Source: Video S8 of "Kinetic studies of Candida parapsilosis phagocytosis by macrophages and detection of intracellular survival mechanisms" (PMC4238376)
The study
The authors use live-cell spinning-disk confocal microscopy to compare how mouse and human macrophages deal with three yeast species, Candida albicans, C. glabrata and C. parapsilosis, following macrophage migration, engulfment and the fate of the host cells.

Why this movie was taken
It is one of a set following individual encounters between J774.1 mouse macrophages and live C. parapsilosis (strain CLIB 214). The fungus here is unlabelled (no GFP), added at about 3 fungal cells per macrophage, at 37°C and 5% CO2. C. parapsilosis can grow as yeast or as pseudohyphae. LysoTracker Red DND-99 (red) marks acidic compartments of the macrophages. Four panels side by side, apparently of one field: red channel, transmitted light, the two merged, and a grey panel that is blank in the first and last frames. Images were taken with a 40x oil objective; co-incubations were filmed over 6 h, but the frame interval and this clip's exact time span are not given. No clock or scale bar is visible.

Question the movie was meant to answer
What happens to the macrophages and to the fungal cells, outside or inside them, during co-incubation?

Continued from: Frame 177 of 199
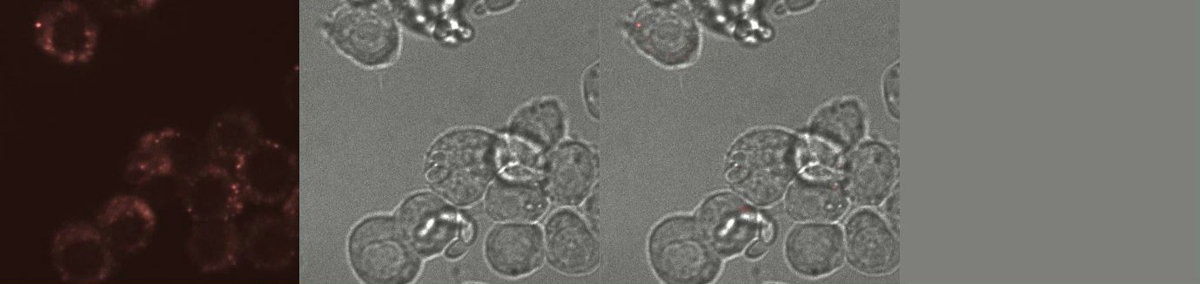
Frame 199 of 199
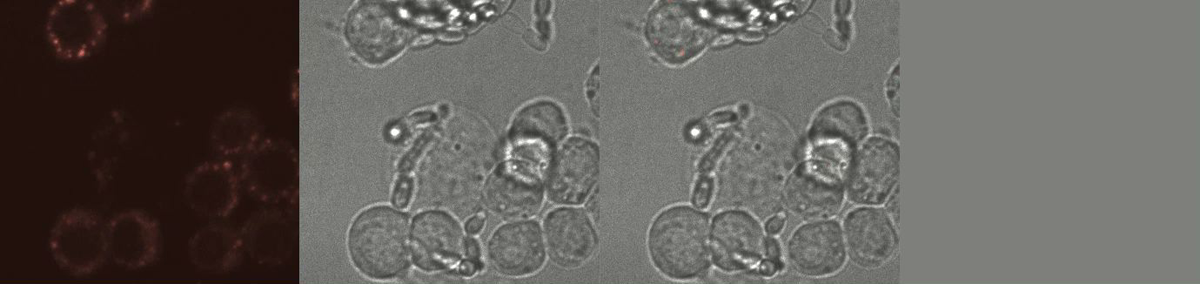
The large macrophage has died by lysis, almost certainly with fungus growing inside it. At frames 184–190 it is still compact, with two oval fungal profiles at its free margin; one coincides with a steady hole in the surrounding LysoTracker signal, so the fungus lies among acidic compartments without a distinct bright ring. Between 190 and 191 the cell outline collapses and a multicelled *C. parapsilosis* chain appears across it, starting from those profiles. By 192–193 a pale, swollen ghost surrounds the chain, which is folded back on itself and, both arms together, is more than twice as long as the macrophage was wide. The fold then opens partly but does not straighten by 199. Such a folded pseudohypha fits growth in confinement; in other work macrophages fold *C. albicans* hyphae, often at septal junctions (PMC8053999). Membrane tearing by the chain or programmed lytic death, such as pyroptosis, could each explain the rupture.

LysoTracker signal over this cell drops by about 70% between 190 and 192 and is nearly gone by 199. Neighbouring macrophages change little, so this is local loss of lysosomes or their proton gradient, not general bleaching.

The upper macrophage survives beside chains that extend past it, and a chain of several yeasts remains outside the lower macrophages.

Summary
Macrophages normally clear yeast by receptor binding, actin-driven engulfment and fusion of the phagosome with acidic lysosomes. Here most visible encounters stalled at contact. *C. parapsilosis* pairs and chains touched macrophages repeatedly but often swung or drifted away (frames 6–37), so binding looked weak or brief. Meanwhile they grew outside. One free pair lengthened steadily, by about 60% between frames 10 and 59, and budded at both ends; a single yeast at the lower macrophages became two cells by 81–83 and about four by 140–160, with its cells staying joined.

The large macrophage followed a different course. Yeast-sized outlines and matching gaps in its LysoTracker signal appeared by frames 3–6, so it had probably engulfed fungus at or before the start. Joined oval cells lay inside it by 67 and stretched across most of its width at 95–97. It cleaved into two lobes by 99, with outlines crossing the waist at 106–108, and became one round cell again by 112, probably through failed cytokinesis. Fungal profiles pressed against its free margin from 146. Between 190 and 191 it ruptured, leaving a swollen ghost, a folded fungal chain and almost no LysoTracker signal.

LysoTracker compartments gathered around some of these outlines, at most as thin or beaded rims (57–65, 79). In other cells they clustered and dispersed reversibly, often without fungal contact.

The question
The movie answers much of it. One macrophage fails to divide and then lyses with a fungal chain inside, and the chain lengthens within it before the rupture. Uptake itself was not seen, so when the fungus entered is unknown, and unlabelled outlines leave some doubt in single frames. Outside, the fungus buds, forms chains and mostly escapes engulfment: the yeasts on the lower macrophage stayed at its margin from frame 28 to 199 despite repeated overlaps. Arrival of drifting chains adds to the numbers. Other macrophages, including the upper one beside large clumps, keep their outlines and acidic rims to the end, though their signal is dimmer. Fungal killing was not measured, and one field cannot show how often macrophages fail to divide or lyse.

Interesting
1. The large macrophage cleaved and then reunited (98–112) with a fungal chain apparently across its waist. In J774.1 cells with *C. albicans*, failed divisions always had hyphae spanning both daughters (PMC3430961), so physical obstruction is likely here too. I am confident of the failure and fairly confident of the cargo; that one caused the other is inferred. Labelled nuclei, membrane and fungus in 3D, with short-celled or killed fungus as controls, would test it.

2. The growing chain had only faint, partial LysoTracker rims. Its phagosome might be poorly acidified, leaky, or acidic but fitted too tightly to show. Expanding *C. albicans* hyphae make phagosomes leak protons (PMC6134096). Confidence is low between these. Fungus carrying a pH sensor and a galectin-3 damage reporter would distinguish them.

3. Rupture took no more than one frame step and released a folded chain longer than the cell. It could be mechanical tearing or pyroptosis; gasdermin D helps *C. albicans* escape from macrophages (PMC8602704). Blocking gasdermin D while imaging chain length and dye entry would separate the two.

